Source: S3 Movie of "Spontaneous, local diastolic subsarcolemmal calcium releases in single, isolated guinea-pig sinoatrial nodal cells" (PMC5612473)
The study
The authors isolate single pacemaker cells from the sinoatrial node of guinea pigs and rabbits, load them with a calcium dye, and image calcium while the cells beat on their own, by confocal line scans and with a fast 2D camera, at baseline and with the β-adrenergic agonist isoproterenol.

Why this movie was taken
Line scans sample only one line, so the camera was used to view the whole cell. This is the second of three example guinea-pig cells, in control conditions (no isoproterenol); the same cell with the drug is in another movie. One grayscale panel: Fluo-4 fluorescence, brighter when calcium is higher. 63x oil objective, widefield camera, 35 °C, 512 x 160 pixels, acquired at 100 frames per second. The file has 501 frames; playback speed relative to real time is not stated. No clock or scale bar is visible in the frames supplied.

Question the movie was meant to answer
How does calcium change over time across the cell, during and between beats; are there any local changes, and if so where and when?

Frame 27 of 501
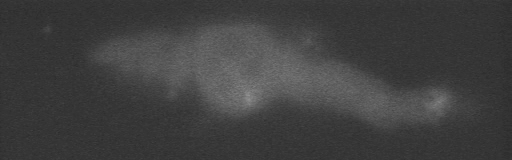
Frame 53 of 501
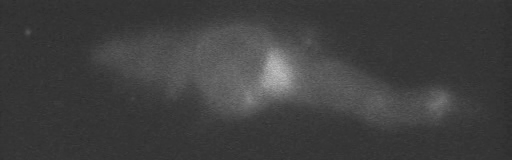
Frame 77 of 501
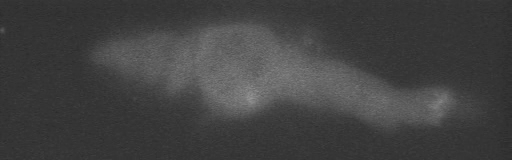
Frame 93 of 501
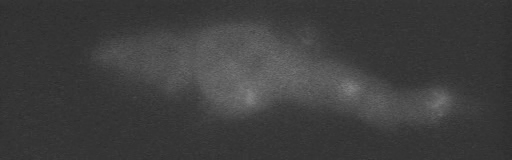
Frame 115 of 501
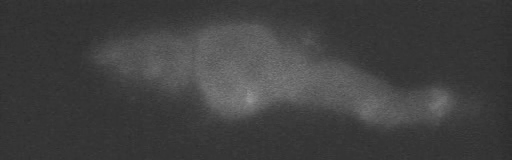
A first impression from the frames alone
One region of the cell recurrently releases calcium late, after the whole-cell peak. Seen: in nine of ten beats this region gains or holds calcium while the shorter arm and nuclear rim are already falling (frames 10, 68, 121, 173, 230, 280, 335, 436, 486). In several beats it forms discrete patches, so slower removal alone does not explain it. Established: late release in heart cells occurs where ryanodine-receptor clusters are poorly coupled to L-type channels. Inference: this stretch may have clusters away from the surface membrane, triggered by diffusing calcium. Release during repolarisation could also add exchanger current at a phase different from the late-diastolic releases usually linked to pacemaking.

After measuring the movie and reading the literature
Late calcium re-release inside a pacemaker cell arm
In one beating guinea-pig pacemaker cell, small spots in one arm release calcium again 20-60 milliseconds after the cell-wide peak on eight of ten beats; the cause is not tested.

The tests that would settle the cause (depth-resolved imaging, receptor and membrane staining, voltage, a second cell) could not be run. What follows is one cell and ten beats.

A pacemaker cell shows one cell-wide calcium rise per beat, preceded by small local releases. The first reader saw the bend of the long arm gain calcium again after the peak. It does, on eight of ten beats rather than nine. The best of three spots regains 16-37 grey levels on those beats; 72 control measurements have a median of 0.04 and a maximum of 8.5. Beat 2 is marginal and beat 8 has none. The rises peak 20-60 ms after the whole-cell peak and almost double the bend's decay time on the strongest beats. Slow removal cannot raise calcium. Contraction is unlikely, though the outline does move: the patches are discrete and vanish on beat 8 with an unchanged cell-wide transient. The bend is not unique: a tip-side spot does the same on seven of ten beats and a neck spot fires later on six.

The mechanism is untested and only partly supported. Interior position, late core peaks, lower first rise relative to baseline at late pixels, and a 4-6 ms delay at one core fit calcium spreading inward. Thickness confounds two of these, and the delay is below one frame. Against poor coupling, the second core is not delayed, the cores' first rise is not small beside the mid-arm, and a smaller first rise does not predict a larger late one. Early re-firing of well-coupled sites, as found in ventricle, is nearly as likely.

One of three bend sites alternates perfectly, high on five odd beats and low on five even ones; a second does so except on beat 4; the third and the tip spot do not. The area test (p = 0.011) omits beat 1, which would break the pattern. I treat alternation as a lead.

No other movie clearly repeats it, but my detector misses beats 6 and 10 even here, and regains in S1, S2 and S4 cannot be separated from motion.

S1 Fig, made from this movie, plots shoulders on beats 3, 5 and 7 without marking or discussing them. Related rabbit pacemaker work places the earliest local releases near half-cycle; atrial central release is known. I judge this a new case, in one pacemaker cell, of a known kind of event.

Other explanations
1. Repeat release by sites that fired normally and recovered early (late-spark account, PMC5796647). For: primary at the cores not reduced against mid-arm; alternation at core B. Against: core A slightly late, lower F/F0 at late pixels. About 0.35.
2. Ordinary local releases arriving very early. For: the arm makes LCRs before beats; neck spot fires 70-180 ms after the peak. Against: bend rises peak by 20-60 ms, before the transient has decayed. About 0.15.
3. Contraction, focus, thickness, slow removal or saturation. For: the outline moves a few px and its apparent width at 30% of maximum shrinks on late beats but not on beat 8 (the threshold shifts with local brightness). Against: discrete patches, absence in beat 8 with equal transient, true rises, no saturation. About 0.1.
A single smooth travelling wave (compatible with 1 or with the favoured cause) is disfavoured by the non-monotonic peak order.

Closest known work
Nearest: PMC5796647 (opened), late Ca2+ sparks and ripples on the systolic transient in rabbit ventricular cells. Same: local, short-range release during the falling transient. Differs: ventricle with t-tubules, confocal line scan; sites were well coupled and early, against the reader's premise.
PMC9855423 (opened): paced rabbit atrial cells; delayed central release and a secondary release on large alternans beats. Differs: cross-section alternans, room temperature.
PMC3695077 (opened): rabbit SAN cells, same camera; LCRs begin on the descending transient, but at about 50% of the cycle.
PMC11592670 (opened): rabbit SANC receptor network under the membrane; core dynamics lumped, so no test.
PMC7007549 (search result only): late sparks in failing heart cells.
Left as new: the event in one guinea-pig SAN cell, 20-60 ms after the peak at fixed sites, and possible alternation at one of them.

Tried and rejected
- Diastolic LCR size at the bend as predictor: rho 0.52 (left) and 0.20 (right), n=9, not convincing.
- Primary amplitude as predictor: none in the bend. A first tip ROI gave rho -0.63, the later one +0.37; dropped.
- Cycle length: late size against next interval rho -0.55, p 0.16; previous interval 0.11.
- Wave speed: not fitted, peak order not monotonic.
- S1 cell shoulder at (130,75): the same in every beat; probable motion, unproven.
- S4 pixelwise comparison: framing and movement prevent it.
- Beat 1 baseline is unreliable (dim first frames).
- One run failed on an index error and was repeated as a check.

